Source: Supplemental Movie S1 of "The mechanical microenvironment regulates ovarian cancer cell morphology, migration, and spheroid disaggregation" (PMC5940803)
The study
The authors grow SKOV3 cells, a human epithelial ovarian cancer line, on polyacrylamide hydrogels of different stiffness coated with fibronectin, and examine cell shape, adhesion, contractile force and movement. The softest gel is close to the average stiffness they measured in normal mouse peritoneum, and the middle one is near the stiffest spots they found there.

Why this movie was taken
It is part of the test of random migration by single cells, with no drug and no directional cue. Nuclei are stained with the DNA dye Hoechst 33342 and appear as white spots on black; cell bodies are not visible. Three panels are stacked, labelled by gel stiffness: 3 kPa (top, soft), 25 kPa (middle, stiff) and 125 kPa (bottom, rigid). Cells were plated overnight in medium with serum, then imaged with a 10x objective every 15 min for 14 h. The clock at bottom right reads hours:minutes. No scale bar is shown.

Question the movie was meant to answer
How do the cells on each of the three gels move over 14 h, and does this differ with gel stiffness?

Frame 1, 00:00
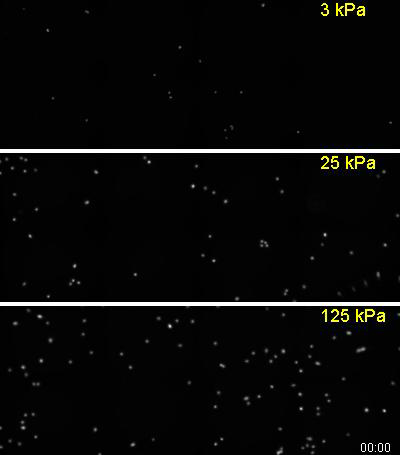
SKOV3 cells have had a night to settle on fibronectin-coated gels, which they grip through integrins. In adherent cells generally, integrins link through talin and vinculin to actin, and myosin II pulls on that linkage. A stiff gel resists the pull, so adhesions can mature and the cell spreads; a soft gel yields, and adhesions tend to stay small. Crawling needs both grip at the front and release at the rear, so speed need not simply rise with stiffness. With the same ligand and no directional cue, the experiment asks how stiffness alone sets random movement, using each nucleus as a stand-in for its unseen cell body.

At the start, the cells are already unequally distributed: fewer than twenty nuclei on 3 kPa, some fifty on 25 kPa and more still on 125 kPa. Weaker attachment on the soft gel could explain this, but so could seeding or choice of field. The soft-gel nuclei also look smaller and dimmer, as expected if poorly spread cells flatten their nuclei less, though focus or exposure could contribute. Most cells sit apart, but some nuclei lie in pairs or tight groups, such as four together on 25 kPa, probably recent daughters or cells in contact. A single frame cannot yet show motility.

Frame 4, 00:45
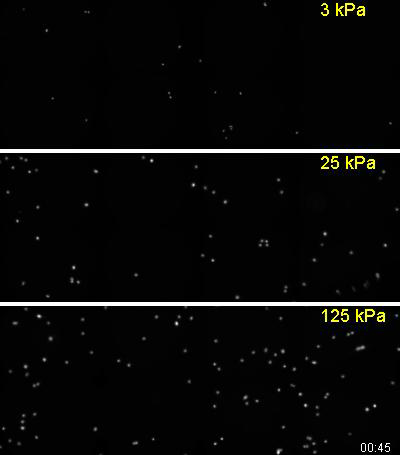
SKOV3 cells are crawling, but unevenly: within each gel a few cells travel while most barely shift. Movers are easiest to find on 125 kPa, where several nuclei advance up to two or three nuclear diameters in 45 min, and some on 25 kPa shift one or two. Most soft-gel nuclei stay nearly in place. One jumps about four of its own diameters in the first 15 min and then holds still, so 3 kPa does not abolish movement, though a single hop could be sudden rear release or slippage of a weakly held cell rather than sustained crawling. Neighbours move in different directions or stay still, which fits self-driven crawling rather than stage drift. More cells on the stiffer gels also means more chances to see a mover, so a stiffness effect is not yet established.

On 125 kPa, two elongated nuclear signals resolve into pairs and draw apart, and one soft-gel signal does the same. These are probably daughters respreading after division, though touching cells that separate would look alike. The foursome on 25 kPa loosens slightly, so its members are not rigidly bound.

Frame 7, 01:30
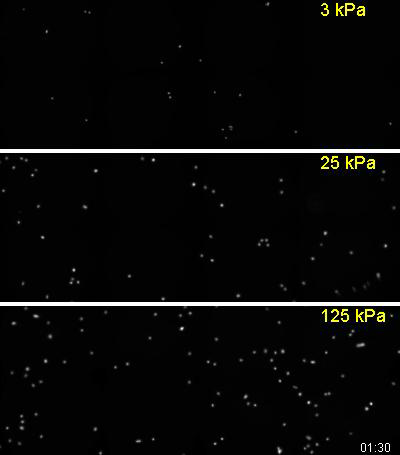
The SKOV3 cells keep crawling on both stiffer gels, while soft-gel cells nearly stop: no 3 kPa nucleus travels much beyond its own diameter in 45 min. The fastest 125 kPa nuclei cover two to three diameters, and several on 25 kPa manage one to two. With so few soft-gel cells, missing an occasional mover is still possible, but the contrast fits weaker traction on a yielding gel.

On 125 kPa, one cell advances steadily, while a nearby cell barely shifts at first and then heads off another way. Each cell probably polarizes on its own schedule, as Rac-driven protrusion settles on one side and myosin II pulls the rear along. Two neighbours move in file, the follower ending where the leader began, perhaps through contact.

Some close pairs on the stiffer gels swivel rather than part, and the 25 kPa foursome spreads only slightly, suggesting that cell–cell contact restrains dispersal.

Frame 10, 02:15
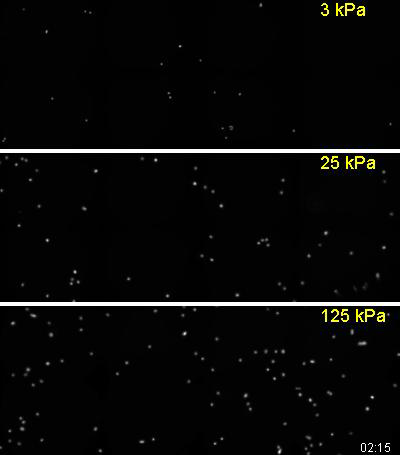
Soft-gel movement still comes as isolated lurches: one 3 kPa cell at the edge of the field shifts about two nuclear diameters within 15 min and then halts, while most of its neighbours barely move. Sudden rear release after a slow build-up of tension would look like this, and so would slippage of a weakly held cell. Two nuclei also come into view at the edge of the soft-gel field. The 25 kPa cells crawl modestly, with a few covering one to two diameters, and the foursome holds together. The longest steps remain on 125 kPa.

There, a close pair separates steadily in opposite directions, roughly doubling its spacing, perhaps as each cell protrudes away from the contact. Another 125 kPa cell runs early and then almost stalls beside neighbours that hardly shift. Such bursts probably reflect changing polarity or slow rear release on a constant substrate.

Two other 125 kPa pairs close up into single elongated signals. Contact alone can thus produce that shape, which weakens my earlier reading of separating pairs as daughters.

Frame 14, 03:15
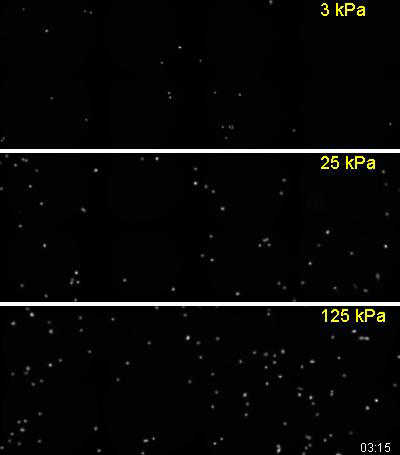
Stiffness so far seems to change how many SKOV3 cells crawl more than how far the fastest can go. One 3 kPa cell travels about three nuclear diameters this hour, matching the leading 125 kPa cells, while almost all its neighbours stay in place. A yielding gel can therefore support traction, perhaps in the few cells that spread and polarize well enough.

On 25 kPa, several cells cover one to two diameters. One barely shifts for half an hour and then sets off, as if its polarity had just resolved or its rear had just let go.

On 125 kPa, movers are the most numerous. Two advance steadily in different directions, while another leaves a nearly stationary neighbour and roughly doubles their spacing. A fourth comes to rest beside a dimmer nucleus, perhaps halted by contact.

One 125 kPa pair swivels and another shifts together while opening slightly, and the 25 kPa foursome stays together, all consistent with cell–cell adhesion.

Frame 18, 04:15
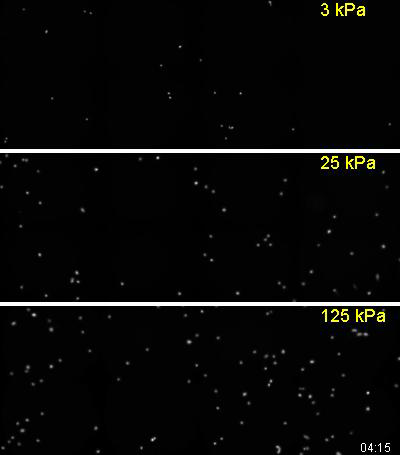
Most SKOV3 cells on the soft gel have gone quiet again, with no 3 kPa nucleus moving more than about one diameter this hour. Low-traction cells that repolarize only occasionally would behave this way, so the earlier soft-gel travellers look like exceptions.

On 25 kPa, several cells now cover two diameters or more, and two others move in a different class. One nucleus emerges near the label and advances three to four diameters every 15 min on a fairly straight course; a second runs along the side of the field at least as fast, on a somewhat different heading. Such speed could reflect weak adhesion, or loosely attached cells carried by fluid, so I would not credit it to stiffness.

Movers remain most numerous on 125 kPa. One crosses toward a neighbour, turns and comes to lie against it; another closes a gap elsewhere. Migration therefore also builds contacts, perhaps held by cadherins. The 25 kPa foursome opens a little as one member edges outward, so its cohesion is yielding.

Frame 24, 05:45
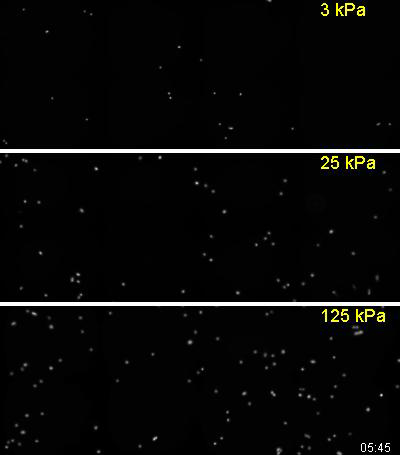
The SKOV3 cells now show two kinds of movement: slow crawling by most, and rapid travel by a few that does not follow gel stiffness. The fast 25 kPa cell keeps its pace, passes close to a bright neighbour and ends beside a pair. More telling, a bright 25 kPa cell that had held nearly still since 00:00 abruptly leaves at about 04:45, covers some ten nuclear diameters in under an hour, its nucleus blurring as if lifted from the focal plane, and stops against another cell. An adherent cell has probably let go. On 3 kPa, one newcomer enters and covers three or more diameters per 15 min while its neighbours hardly move. If these nuclei are the usual 10–15 µm wide, these speeds are of order 100 µm/h, well beyond adhesion-limited crawling; SKOV-3 cells at a wound edge average about 7 µm/h (PMC8298526). All three head broadly the same way, so weak attachment plus fluid drift remains possible.

On 125 kPa, crawling is slower but shared by more cells; one bright nucleus covers about four diameters as it rounds a stationary bright neighbour. Two cells converge from opposite sides, and a close pair merges, swivels and reopens while shifting together, as expected of cells adhering to each other rather than dividing. The 25 kPa foursome opens by about one more diameter.

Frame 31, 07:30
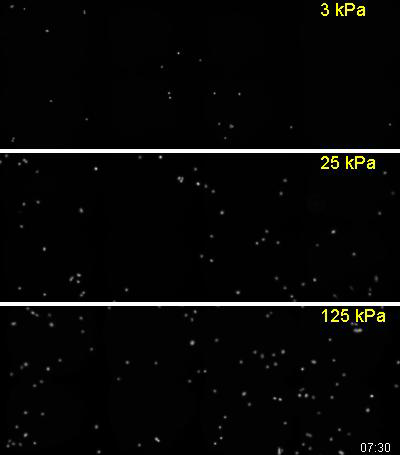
The fastest movers now look more like loosely attached cells being carried than like crawlers. A tight clump of nuclei enters on 25 kPa and travels about three nuclear diameters every 15 min as one unit, passing neighbours that barely shift. It heads broadly the way the fast 3 kPa cell does before that cell leaves the field. Independently polarized cells would rarely share a speed and heading, so fluid drift of a poorly anchored aggregate is the better guess, and I would leave these out of any stiffness comparison. The fast single 25 kPa cell quits the pair it had reached, moves nearly three diameters within half an hour and then lodges against another nucleus, so such cells can be caught again. Another newcomer slips into the soft-gel field by 07:15 and lingers near its edge.

Among the slow cells, a soft-gel cell that had barely moved since the start now shifts about two diameters, and a close pair moves together; most others hold still. The 25 kPa foursome loosens further as one member edges outward.

On 125 kPa, the bright nucleus turns back two to three diameters toward where it set out, still beside its stationary neighbour; a pair opens while shifting, and two cells move in file toward another pair. Contacts there keep forming and releasing.

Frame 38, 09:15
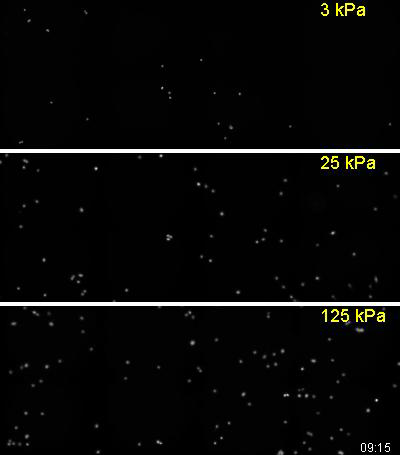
A settled soft-gel cell has come loose. The 3 kPa cell that held its place until about 07:00 now lengthens its steps from just over one to about four nuclear diameters per 15 min, lodges beside a close pair by 08:45 and stays there. Rear release, loss of adhesion or a push from fluid could start such a run; contact probably ended it. The 3 kPa newcomer also lingers near the field edge and then, from 08:15, swings past a stationary neighbour at about two diameters per 15 min.

The loosely held cells on 25 kPa are less uniform than simple drift predicts. The clump slows from over two nuclear diameters per 15 min to about two, bends its course and swivels as its nuclei rearrange, yet stays together. Weakening flow over a poorly anchored aggregate still fits, but growing adhesion or some collective crawling is also possible. A further fast nucleus emerges from under the label by 09:00. Among slower cells, a soft-gel pair shifts two or three diameters early, turns through about a right angle and then settles. One 25 kPa cell advances steadily about three diameters, while the foursome keeps opening slowly.

On 125 kPa, a pair moves two or three diameters toward a row of cells while closing its own gap, consistent with coupled migration. The bright nucleus there slows to under two diameters overall, so even on a rigid gel persistence varies.

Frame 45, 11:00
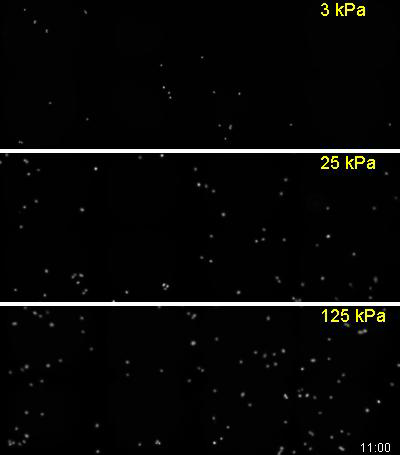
Crawling has quietened on both stiffer gels. Of about 85 nuclei on 125 kPa, only one clearly shifts two diameters and most move under one in 1 h 45 min; on each of the two gels about one nucleus in eight or nine moves by roughly a diameter or more. The early lead of 125 kPa has therefore gone in this interval. Mature, slowly released adhesions could explain the stall, as could cell–cell contacts or a shared cause such as light exposure. One tight pair on 125 kPa swivels within 15 min and then stays locked at the new angle, so contacting cells still pull on each other. Another nucleus there brightens and stays bright, perhaps from condensing chromatin, but no division follows yet.

On 25 kPa, the fast cell from under the label covers about six diameters and then stops dead at 10:00, with no neighbour touching it, as if a loosely held cell had gripped the gel. Among crawlers, one covers about three diameters and one steadily closes on its neighbour, while the foursome opens a little more. The clump keeps about two diameters per 15 min, swivelling along a bowed path past near-stationary cells. That steady pace weakens the fading-flow idea, but carriage and collective crawling remain possible.

On 3 kPa, the newcomer wanders back and forth, ending between one and two diameters nearer a neighbour; the cell that stopped beside the pair remains there.

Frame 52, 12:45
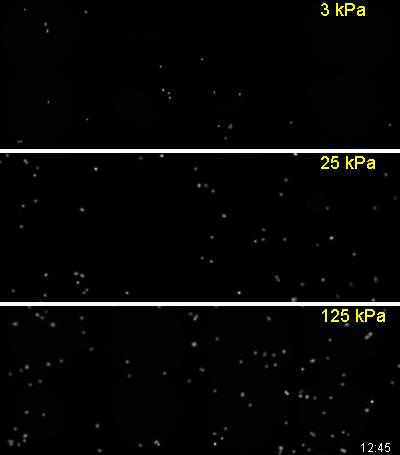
Most SKOV3 cells now hold their places on all three gels, and the movement that remains often ends in contact. The wandering 3 kPa newcomer jumps about three nuclear diameters within 15 min, then stays beside its neighbour while the other soft-gel cells barely shift. A loosely held cell slipping, or sudden rear release, could cause this, and cell–cell adhesion could hold it afterwards.

On 125 kPa, one cell travels about four diameters to join a small group. A bright nucleus sits still for an hour before moving one to two diameters, again as if polarity or rear release set the timing. Two close pairs there swivel as they shift together, so contacting cells still exert force on each other.

On 25 kPa, the clump leaves the field by about 12:00 without slowing much, so whether it was carried or crawling stays unresolved. The fast cell that stopped at 10:00 has not moved since. The foursome, now about seven diameters across, almost stops opening, and another pair draws together. One nearly stationary nucleus becomes compact and bright between 11:30 and 11:45 and remains so, which could be mitotic condensation or early death; no daughters appear.

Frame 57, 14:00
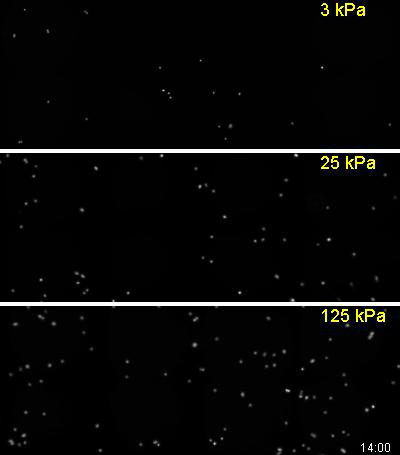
The most active SKOV3 cell in the last 75 min is on the softest gel: the newcomer that had lodged against a neighbour by 11:15. It hugs that neighbour at first, then moves away with lengthening steps, from under one nuclear diameter per 15 min to roughly four. Late rear release or a breaking cell–cell contact could cause this; its earlier jumps make near-detachment at least as likely. Most other 3 kPa cells stay put. A bright nucleus appears well inside the soft-gel field by 13:45, probably a suspended cell settling, which strengthens the case that some fast travellers were loosely attached.

On 25 kPa, one cell moves about two diameters, while close groups persist. On 125 kPa, two close pairs swivel, one cell moves about two diameters against a bright neighbour, and another narrows its gap. Contacting cells are still exerting force on one another.

Over 14 h, slow crawling was more widespread on the stiffer gels at first, then faded on both, and was intermittent everywhere; the fastest travel did not follow stiffness. Unequal cell numbers and possible drift mean that tracking many cells is needed to rank the gels.

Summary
SKOV3 cells grip fibronectin through integrins, and myosin II pulls on those adhesions; crawling also requires polarity and rear release. In adherent cells generally, a stiffer gel supports stronger adhesion and traction. The nuclei report only where each hidden cell goes.

Early on, many 125 kPa cells and fewer 25 kPa cells crawled, while most 3 kPa cells stayed put apart from isolated hops. Over the first 2 h, about half of the tracked 125 kPa nuclei and a third of those on 25 kPa moved roughly a nuclear diameter or more. Crawling was intermittent everywhere and faded on both stiffer gels; by 06:00–08:00 their share was about one in ten. From about 03:30, a few fast cells on the two softer gels, and a 25 kPa clump from about 07:00 to 12:00, outpaced ordinary crawling, perhaps because they were weakly attached. Two had been settled for hours before running: a 25 kPa cell at about 04:45 and a 3 kPa cell from about 07:15, which lodged beside a pair by 08:45. No 125 kPa cell travelled this fast. The 25 kPa foursome opened steadily, from little over one nuclear diameter across to about seven.

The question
The movie answers partly. Cells on all three gels can move, without an evident common direction among slow crawlers, but sustained crawling is rarest on 3 kPa. Comparing 00:00 with 14:00, most identifiable soft-gel nuclei remain within about two diameters of their starting places. On each stiffer gel, roughly two in five tracked nuclei end about two diameters or more away. The contrast between 25 and 125 kPa is confined to the early hours; afterwards both slow to similar levels, so the two cannot be ranked firmly. Fast travellers on the softer gels show that stiffness does not set top speed. Unequal numbers, one field per gel and possible drift prevent a firm estimate.

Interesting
Both stiffer gels slow with time: mean net speed of slow crawlers falls about threefold over 14 h, while the soft gel stays low throughout. I am confident of the slowing, not its cause. Because the gels share it, a common cause such as Hoechst and light exposure deserves testing beside maturing adhesions and contacts; low Hoechst doses can already inhibit proliferation in other cells (PMC11468280). Few convincing divisions and a 25 kPa nucleus that stays condensed from 11:45 without daughters point the same way. Compare Hoechst-free phase imaging, varied light doses and a death marker.

Settled cells can switch to fast travel, and travellers can stop: one 25 kPa cell halts at 10:00 away from neighbours and stays fixed for 4 h, while others lodge against cells. Frame-by-frame positions make the identities fairly secure; whether the runs are detachment, drift or crawling is not. Membrane labels, adhesion imaging and tracer beads would separate these.

The foursome disperses while other pairs swivel together, and one bright 125 kPa cell loops around a stationary neighbour, never straying more than about five diameters. Contacts may therefore restrain movement to different degrees. I am confident of the spacing changes, less of adhesion. Cadherin imaging or blockade, with membrane labels, could test this.

